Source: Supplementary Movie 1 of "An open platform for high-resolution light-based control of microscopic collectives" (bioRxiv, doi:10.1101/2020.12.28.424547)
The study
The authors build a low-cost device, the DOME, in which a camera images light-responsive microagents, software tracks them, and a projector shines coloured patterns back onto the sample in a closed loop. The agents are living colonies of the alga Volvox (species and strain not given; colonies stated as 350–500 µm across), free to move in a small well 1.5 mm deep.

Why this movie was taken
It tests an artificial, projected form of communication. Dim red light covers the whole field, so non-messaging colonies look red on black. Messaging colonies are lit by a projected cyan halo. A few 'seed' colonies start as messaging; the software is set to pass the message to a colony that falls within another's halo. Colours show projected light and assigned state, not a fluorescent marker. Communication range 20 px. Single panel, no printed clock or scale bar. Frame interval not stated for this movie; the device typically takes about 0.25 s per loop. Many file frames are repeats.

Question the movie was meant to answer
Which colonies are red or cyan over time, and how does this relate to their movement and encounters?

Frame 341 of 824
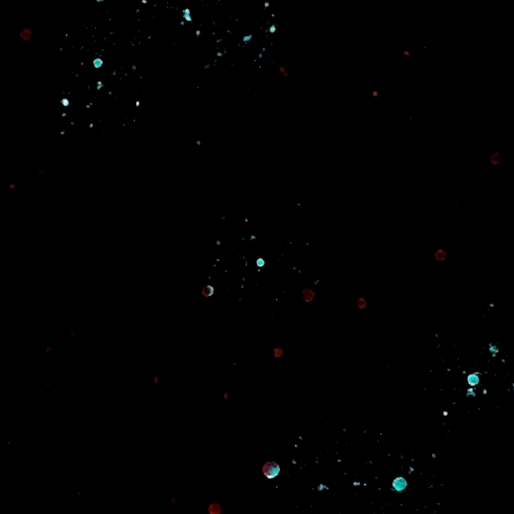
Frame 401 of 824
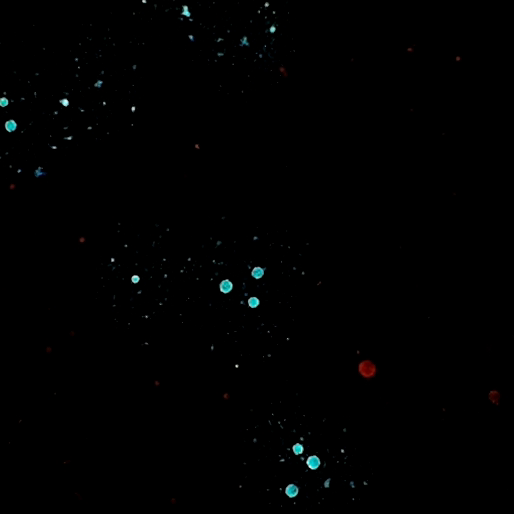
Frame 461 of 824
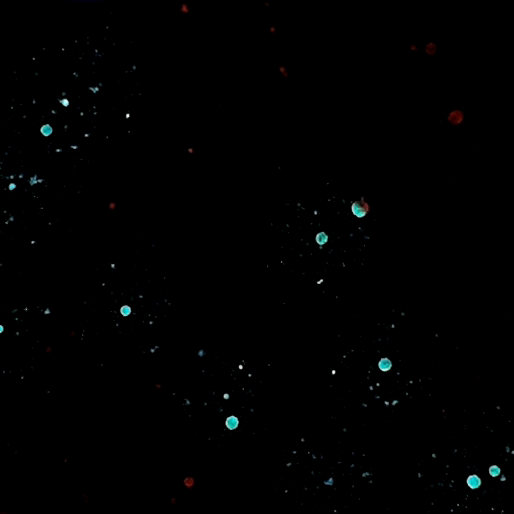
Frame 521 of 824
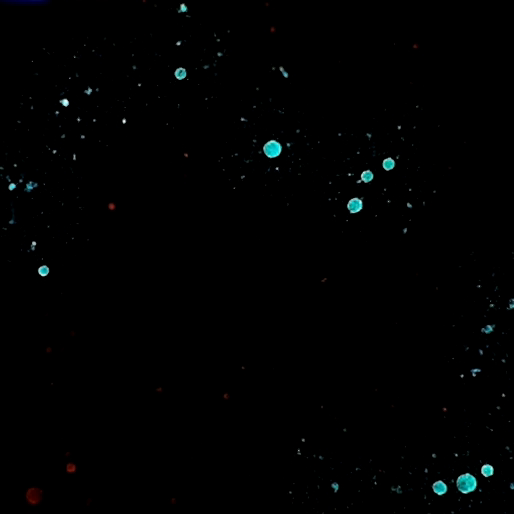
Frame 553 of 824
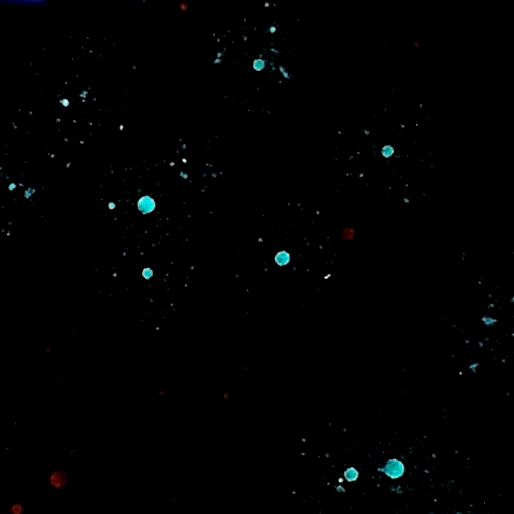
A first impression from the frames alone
Photobraking may act as a hidden feedback that holds newcomers near a messenger and helps the message spread. Seen in frames: recruits stall inside halos and short-lived lit trios form, then break up as the recruits speed up again. Fast or grazing passages, such as the follower at 569-579, often fail to transfer. Inference: braking lengthens residence in the halo, raising transfer probability and local density, while adaptation later releases recruits as mobile carriers. The artificial signal would then alter the encounter dynamics that carry it. The notes mention longer residence only briefly.

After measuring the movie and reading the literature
Light briefly brakes Volvox; help spreading messages unproven
In 37 of 38 events, swimming algae slowed when a projected halo first touched them and then typically recovered within about ten seconds, but we could not show that this keeps them near the messenger longer or helps the message spread.

The test that would decide this, the same software rule with a red or invisible halo, does not exist in the paper's movies. What follows is what one movie can show.

Volvox colonies respond to a sudden rise in light by stopping or slowing, then adapting. Here software projects a cyan halo around 'messaging' colonies and passes the message to colonies that enter it. The first reader proposed that the halo brakes newcomers, holds them near the messenger and so helps the message spread.

The braking is seen. In 37 of 38 first-light events, on 33 tracks, colonies slowed, to a median 0.43 of their earlier speed; unlit colonies gave 1.02. Median speed was back to normal after about 7-9 s, though recovery varied. In Movie 4 only targeted colonies slowed; in Movie 2 just 8 of 14 did. The paper itself reports slowing and resumption, and Volvox rousseletii is known to slow after light-on and recover.

The consequence is not supported. Newcomers stayed near messengers no longer than unlit pairs stayed together: 9.5 against 9.0 s, n=23 and 16, half cut off. Lit groups form and break up, but close pairs fall from 10.2% to 5.6% once both are lit for 10 s, near the 4.7% of red pairs. Full lighting followed first contact within a second in 19 of 34 events.

We also asked what would have happened had newcomers not braked. Starting at 65 px, 20 of 25 entered in fact and 20 would have entered anyway. Other starting distances lean towards the first reader: from 70 px, 8 entries were gained and 4 prevented, and an earlier version gave 4 and 1. Excess time near the messenger was 0.75 s against 0.13 s for unlit pairs in one setting, p=0.13. A small positive effect therefore remains possible. Simulations with assumed transfer rules changed the time to half spread by about 5% or less, in either direction.

One cited example is misread. The follower at 565-577 did not pass too fast: it was half-lit at the rim, slowed, and the messenger swam away. Other colonies sat half-lit for seconds, but a general rim barrier is not shown either.

Cause is untested throughout: that an adapted messenger makes its partner's stop unimportant is inference, and lost messages may reflect software identity failures. About a hundred encounters with each halo type would settle it.

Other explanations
1. Positive feedback as proposed (about 15%). For: braking in 37 of 38; gained entries exceed prevented in some settings (8 vs 4; 4 vs 1). Against: residence 9.5 vs 9.0 s; gain 3 vs 3 at 65 px; short lags; no significant difference.
2. Negative feedback, newcomers stalled at the halo rim (about 7%). For: half-lit stalls at 457-469 and 485-493, follower left behind, 9 of 34 lags at least 3 s; later entry in 8 of 25 vs earlier in 5. Against: the 5 earlier include 4 that would never have entered; lag with size is partly geometry and my lit-area threshold.
3. Clustering from proximity recruitment alone: favoured for the lit groups; close pairs fall from 10.2% to 5.6% after 10 s lit. Against: 5.6% is still slightly above red 4.7%; untested statistically.
4. Segmentation artefact of half-lit discs: unlikely; slowing outlasts partial lighting and Movie 4 shows it only in targeted colonies.
5. Software identity loss behind lost messages: possible; 11 lit tracks turned red and IDs are reassigned after collisions. Untested case by case.

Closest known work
Nearest: PMC2920248 (opened). Volvox rousseletii slows after a dark-to-light switch, with 2-3 s of reversed anterior beating, and regains speed by about 2-4 s. Same: brake then recovery. Differs: uniform light, known species, faster recovery. Left as new: only numbers for braking at projected halos, no new kind of response.
PMC6478726 (opened): simulated speed alters contagion non-monotonically. Same: motility, contact and spread. Differs: the signal does not brake.
PMC7705763, PMC9253087 (search text only): contagion in active-particle simulations.
PMC6089911 (search text only): light-activated particles with feedback-controlled motility; density rule, no message.
PMC11009755 (opened at passages): later device for mammalian cells; passages do not address this.

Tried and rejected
Residence, raw and with censoring: no difference, low power. Straight-line counterfactual with red-red control: no significant difference, sensitive to starting distance. Pair clustering. Simulation. Not used: a check's 'first->full' column (indexing error; lags come); a check (syntax error). In a check, 'equal 12' includes 4 that never entered either way. My first version's hint of a rim barrier as the leading novel reading was weakened by a check.

